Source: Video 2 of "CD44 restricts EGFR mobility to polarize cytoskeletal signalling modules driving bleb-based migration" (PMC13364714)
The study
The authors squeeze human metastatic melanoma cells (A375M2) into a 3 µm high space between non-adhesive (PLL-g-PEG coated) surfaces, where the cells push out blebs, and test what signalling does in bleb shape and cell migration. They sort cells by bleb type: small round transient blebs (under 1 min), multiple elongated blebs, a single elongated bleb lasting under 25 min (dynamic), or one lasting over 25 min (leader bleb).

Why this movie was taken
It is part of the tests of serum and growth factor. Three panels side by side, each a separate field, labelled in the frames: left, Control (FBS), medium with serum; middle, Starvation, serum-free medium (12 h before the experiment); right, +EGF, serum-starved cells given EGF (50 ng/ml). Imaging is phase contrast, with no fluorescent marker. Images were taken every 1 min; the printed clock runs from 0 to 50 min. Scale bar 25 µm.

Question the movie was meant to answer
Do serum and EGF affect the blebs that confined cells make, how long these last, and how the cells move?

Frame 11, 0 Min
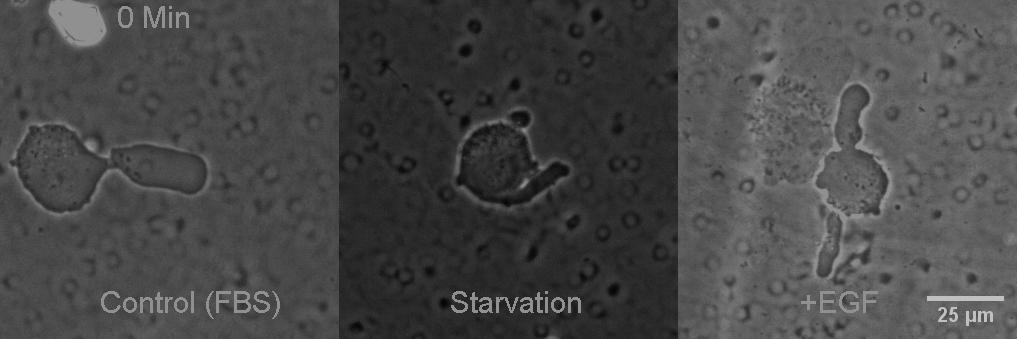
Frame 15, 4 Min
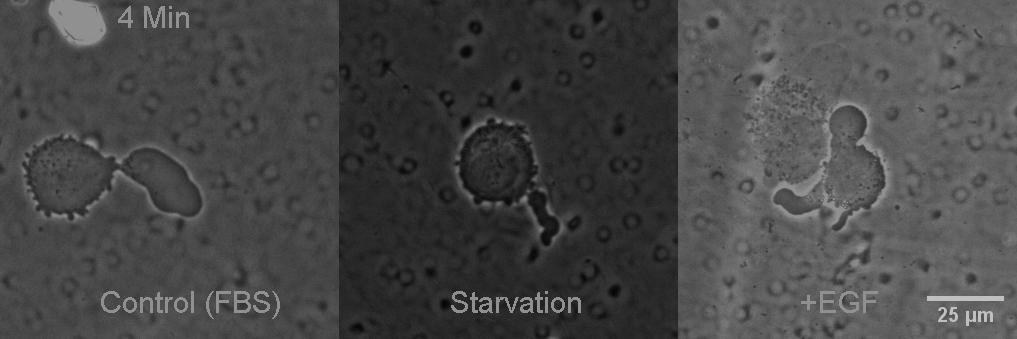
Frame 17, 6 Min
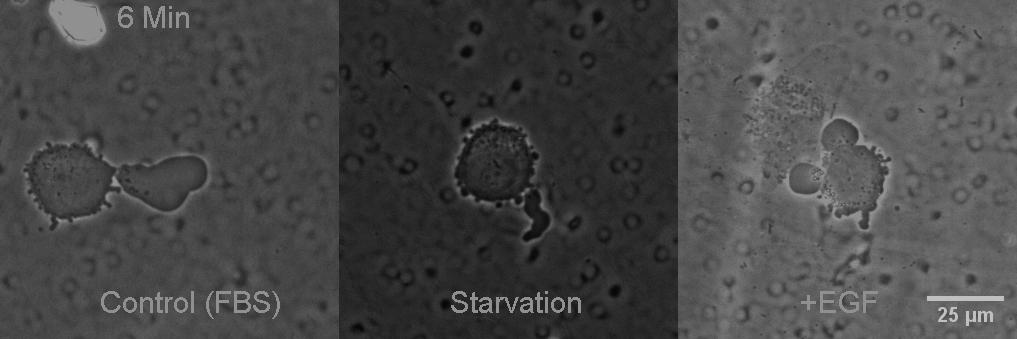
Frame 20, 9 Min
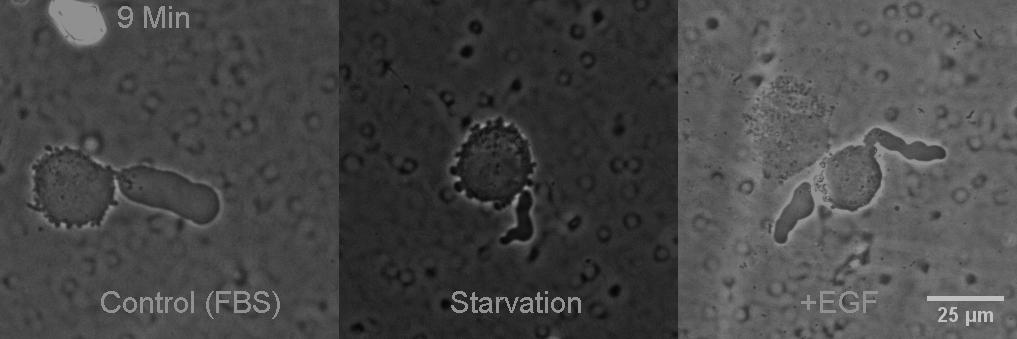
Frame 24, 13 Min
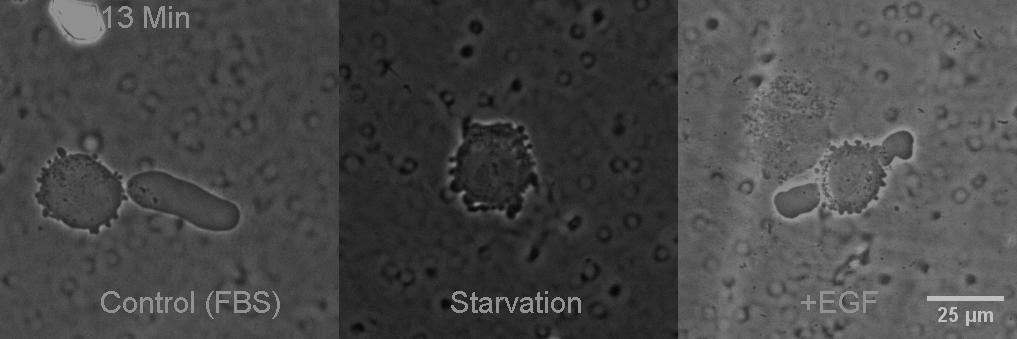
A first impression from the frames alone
Opposed blebs grow and fail nearly in phase, suggesting a whole-cell rhythm rather than only competition between outlets. Seen: two blebs on opposite sides shorten together (about 2-6 min). Two replacements grow together (7-10 min) and round up together (11-15 min). Another pair starts within about a minute of each other (15-16 min) and grows together to 18 min. The knob-rich body states cluster near 4-6, 12-15, 24-28, 30-35 and 40-44 min, with smooth states near 7-10, 17-22, 38 and 45-47 min, so the rough spacing is 7-12 min. Inference: if distant outlets only competed for one pressure, one should grow as the other shrinks, and that happens mainly between old and new generations. Synchrony within a generation fits a cell-wide pulse of contractility (RhoA/myosin or calcium) that empties all mature blebs and opens new sites. The single-outlet phase after about 26 min keeps the knob cycle but loses the pairing. This is one cell with few cycles.

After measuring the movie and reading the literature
Paired large blebs rise and fall nearly together
In one squeezed melanoma cell given EGF, three successive pairs of large blebs grew and failed nearly together, new blebs filled as old ones emptied, and the body edge was smooth when the blebs were large and knobby when they were small, but no regular clock could be shown.

What could not be shown comes first. This is one +EGF cell with four bleb generations. A rhythm was tested and not found, the cause cannot be tested in phase contrast, and no second +EGF cell exists in the movies opened.

A melanoma cell squeezed to 3 µm pushes out pressure-driven blebs. Here two large blebs usually coexist on different sides of the body. Traced with checked outlines, the pairing is real in three of four generations: all three onsets seen were matched within one frame, sisters reached half-collapse 0.4, 0.6 and 2.4 min apart, and in 11 of 11 minutes of fast loss the other sister shrank too. Raw frames show it by eye. The fourth generation goes the other way: H and G start within a minute, then H vanishes while G doubles. The first reader's 'loss of pairing' is therefore one sister winning.

The body edge follows the blebs. When total bleb area is high the edge is smooth, and when it is low the edge is knobby (Spearman -0.87, 0-25 min). This is not a clock: autocorrelation at 6-13 min is within AR(1) surrogates (p = 0.22).

Total bleb area peaks near 2378, 2465, 2528 and 2439 px, the last as a single bleb, and new blebs fill while old ones empty. But the total is not fixed: it dips 29-42% between generations and falls further at 43-44 min.

My reading is a relay under shared pressure, in which blebs born together fail at similar ages (about 0.55). Age-aligned non-sisters resemble each other about as well as sisters, so correlation alone does not prove coupling. A contractile pulse (0.25) would also give joint shrinkage, and independent chains match by chance in 2-12% of simulations. Whole chain sums barely correlate (r 0.08).

Elsewhere the support is by eye. The 'Multiple' cell of Video 1 has one burst of three blebs with loss of knobs, but mostly mixed-age blebs; measurement failed there. Control and starvation cells were not traced, so a role for EGF is untested.

The paper classes blebs and plots lifetime and migration; Extended Data Fig. 1F-K shows this experiment without timing between blebs. The review file was unreadable and later figures were not opened. That pressure release at one bleb can limit blebbing elsewhere is known, though not in all cells. What is left is a modest new case in one cell, worth tracing in the authors' 70 EGF cells.

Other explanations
1) Cell-wide contractile pulse (RhoA/myosin or calcium), the first reader's idea. For: 11 of 11 joint shrinkages, matched onsets, knobs on much of the edge. Against: no significant periodicity (p = 0.22), collapse of pair 3 staggered by 2.4 min, opposite fates in pair 4. Rising body area is no clean test, since contraction of bleb cortex would also fill the body. Needed test, not possible here: reporters at seconds intervals. Probability 0.25.
2) Independent bleb chains in phase by accident. For: similar lifespans would hold an accidental phase; 2-12% by simulation. Against: knobs vanish around the body at each birth. Probability 0.15.
3) Sideways competition between sister outlets. For: pair 4 (2 of 2 fast minutes) and old versus new generations. Against: pairs 1-3 (0 of 11). Rejected as the whole account.
4) Artefact of splice, focus or outline. For: label overlap, neck placement. Against: pairing is plain in raw frames. Probability 0.05.

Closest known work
Nearest, opened by passages: PMC3989058, bleb review. Same: pressure relaxation by blebs or electroporation reduces bleb growth elsewhere in some cells, while in melanoma M2 cells interfering with blebs in one part does not affect others. Differs: no paired long blebs under confinement. Left as new: matched birth and failure of large blebs, and knobs in antiphase with them, over tens of minutes in one A375M2 cell.
PMC8253594 (opened by passages): A375-M2 under confinement; areas of largest and of all blebs, retraction rates; no timing between blebs of one cell in the passages read.
PMC4522647 (opened by passages): A375 leader blebs, cortex tension and pressure; no synchrony in the passages read.
PMC9053814 (abstract only): plugin for bleb areas and migration.
PMC11378911 (abstract only): excitable Rho in endothelial cells, a possible mechanism for rival 1 in other cells.

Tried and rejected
Segmentations by threshold, halo flood and a first watershed leaked and were replaced by a check. The synchrony index on four other cells is discarded for bad outlines; for +EGF the sector index (about 0.1, toward compensation) mixes replacement across generations with sister timing. Summed upper and lower chains over 0-25 min: level r only 0.08, minute-change r 0.33, circular-shift rank 0.04 with one wrong shift giving 0.46; this is weak and against strong synchrony of the whole traces. G/H minute-change r (0.91) rests on 4 intervals that include start and end points and is set aside. Knobs against the next minutes' change in total: 0.48, too coarse for cause. Control and starvation cells were not traced, so dependence on EGF is untested.

